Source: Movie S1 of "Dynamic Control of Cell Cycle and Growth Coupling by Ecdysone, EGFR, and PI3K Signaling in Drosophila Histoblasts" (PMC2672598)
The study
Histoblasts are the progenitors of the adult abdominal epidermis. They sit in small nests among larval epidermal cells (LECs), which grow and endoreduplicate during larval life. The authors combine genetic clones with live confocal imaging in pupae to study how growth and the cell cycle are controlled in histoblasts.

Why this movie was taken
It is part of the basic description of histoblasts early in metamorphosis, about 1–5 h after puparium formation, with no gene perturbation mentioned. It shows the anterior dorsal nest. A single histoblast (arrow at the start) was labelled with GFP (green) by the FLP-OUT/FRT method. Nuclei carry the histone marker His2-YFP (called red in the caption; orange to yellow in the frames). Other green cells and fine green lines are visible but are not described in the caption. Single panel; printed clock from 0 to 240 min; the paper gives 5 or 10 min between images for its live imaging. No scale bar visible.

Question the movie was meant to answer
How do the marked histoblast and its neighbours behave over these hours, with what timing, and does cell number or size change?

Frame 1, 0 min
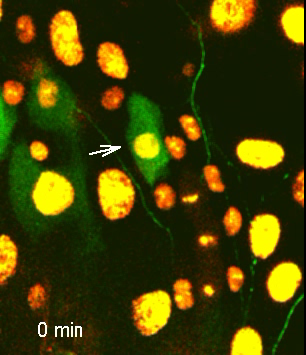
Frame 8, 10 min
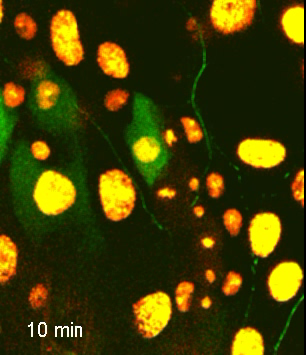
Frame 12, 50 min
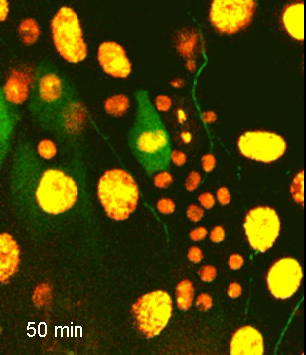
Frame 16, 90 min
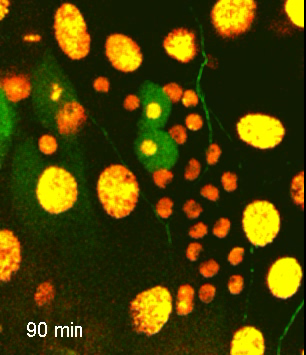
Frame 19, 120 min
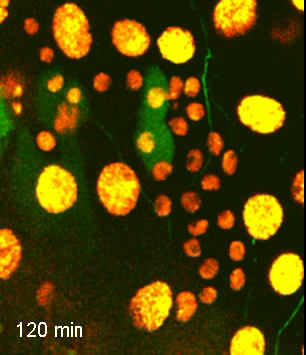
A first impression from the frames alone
Mitotic phase may be ordered by position: the second wave sweeps from the far end of the nest toward the clone. Seen: at 160 min condensed chromatin is concentrated in the far half of the nest. At 170-180 min the middle and the cells beside the clone are in metaphase or anaphase, at 190-200 min the clone-side end, and at 210-220 min the outer marked sister. The adjacent nest follows at 220-240 min. The first wave is less tidy, starting in the middle and far half, but it also ends at the clone end (50-80 min) before the adjacent nest divides (90-120 min). The earliest first-round divider lies mid-nest and its likely daughters divide late, so position may predict the second division better than lineage does. Inference: a graded hormone exposure, a morphogen gradient, mechanical coupling or neighbour-to-neighbour signalling could set the phase. Chance order in a single nest is also possible.

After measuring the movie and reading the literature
Division order follows position within a histoblast nest
In one small group of fly skin progenitor cells the second round of divisions runs roughly from one end to the other over about 50 minutes, and a second group is also ordered, but its latest cells are daughters of the latest mothers, so no positional signal needs to be assumed.

Histoblasts leave a long G2 arrest at the start of metamorphosis and cleave without growing. The source paper calls the first divisions metasynchronous. Does the imperfect synchrony have a spatial order?

In the second wave of Movie S1 it does. I read chromatid separation by eye, not blind, in 20 daughters of the nest plus two of an outlying family. By 170 min, 6 of 9 cells in the far half had divided against 1 of 11 in the clone-side half. Family means follow position (rho -0.81, p 0.003, 10 families), also without the clone, when any family is left out, and when shuffled data may choose their own axis (p 0.02). It is not a clean front: one mid-nest pair is late and one cell by the clone is early. The first wave fails the same free-axis test (p 0.20), so only the late clone end is secure there.

Movie S4, another nest at 5 min intervals, is ordered along its long axis in both waves (rho 0.74, 14 cells; 0.48, 28 cells), and without its sos clone. It seems to run the other way: S4 begins at the tapered, fibre-side end, where S1 ends. Axes are not marked, and Figure S2 shows S4 mirrored, so anatomical direction is unknown. The other movies were not counted.

Position or lineage? The two nests disagree. In S1, position predicts timing with mother's time held constant (partial rho -0.80, p 0.003), mother's time does not (p 0.72), and in 5 of 5 sister pairs that differ, the far sister goes first. In S4 the two latest mothers of 14 give the four latest daughters of 28, including a mid-nest family that is out of place for a sweep. The plainest account is that smooth differences in release from G2 are largely inherited through short, similar cycles, with some local influence possible in S1. Apparent compensation of cycle length is mostly arithmetic. No hormone, morphogen, mechanical or neighbour signal is tested in these movies.

Ordered release from G2 is known in notum sensory precursors, where Delta and Scabrous are needed. For later histoblasts, no spatial pattern of cycle time was reported. I found no report of order within the prepupal nest, but an older histoblast paper cited by the source was not read. Blind tracking of several axis-marked wild-type nests, with lineages, would settle direction and whether position acts beyond inheritance.

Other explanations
(a) Local positional cue acting in wave 2 (hormone or string gradient, neighbour signalling, mechanics), 20%. For: S1 partial and sister-pair results. Against: S4 late lineages stay late (4 of 4); direction looks opposite in S1 and S4 relative to the tapered, fibre-side end (landmark homology inferred). Late mothers do have shorter daughter cycles in S1 (rho -0.94), but unrelated times would give -0.81 by arithmetic alone (p 0.04; p 0.08 without M; p 0.16 without M and clone). The narrowing of spread (SD 24.6 to 14.0) has p 0.04, falling to p 0.09 and 0.45 with the same exclusions. No perturbation or reporter tests it.
(b) Chance, 10%. S1 wave 2 free-axis p 0.02, but wave 1 p 0.20. S4 wave 1 p 0.018; wave 2 p 0.038, treating sisters as independent, so overstated.
(c) Artefact, under 5%. Drift, focus and saturation cannot make chromosomes separate; reading bias is the real risk, as scoring was not blind.
(d) Marked clone delaying its end: accounts for at most 2 of 20 daughters; order holds without it.
(e) Cell size or depth: untested.

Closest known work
Nearest in kind: PMC8933001 (opened by passages): notum sensory organ precursors leave G2 arrest in a centrifugal mitotic wave that needs Delta, Scabrous and protrusions. Same: spatially ordered release from G2 in separate fly cells. Different: rows of neural precursors, one division, mechanism shown.
Nearest in tissue: PMC2672598 (source, opened): metasynchrony named, spatial order not reported. PMC8967408 (opened by passages): cleavage cycles about 2.7 h before 3 h APF; in the later expansion phase 'no obvious spatial patterns in cell-cycle time'. That is cycle length at a later stage, not phase order in the prepupal nest.
Abstract only: PMC3813724 (syncytial embryo wavefronts); PMC4538364 (miR-965, string and ecdysone in histoblasts).
What is left as new: the measured order within the prepupal nest in two movies. The source's older reference 7 was not read and may already describe it.

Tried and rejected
Repeated frames as cause: only at the ends. Automatic detection as sole measure: too many misses and false hits. Clone-driven gradient: order survives exclusion. Resynchronisation by cycle compensation: mostly arithmetic, not robust. Fixed direction tied to the tapered, fibre-side end: S1 ends there, S4 starts there. Position generally beating lineage: true in S1, contradicted by the late families in S4. An early partial scoring of S4 wave 2 (14 cells) gave a non-significant rho of 0.36, p 0.21; it missed much of the right half, and 28 cells give 0.48. Scoring S3 per nucleus: not possible.

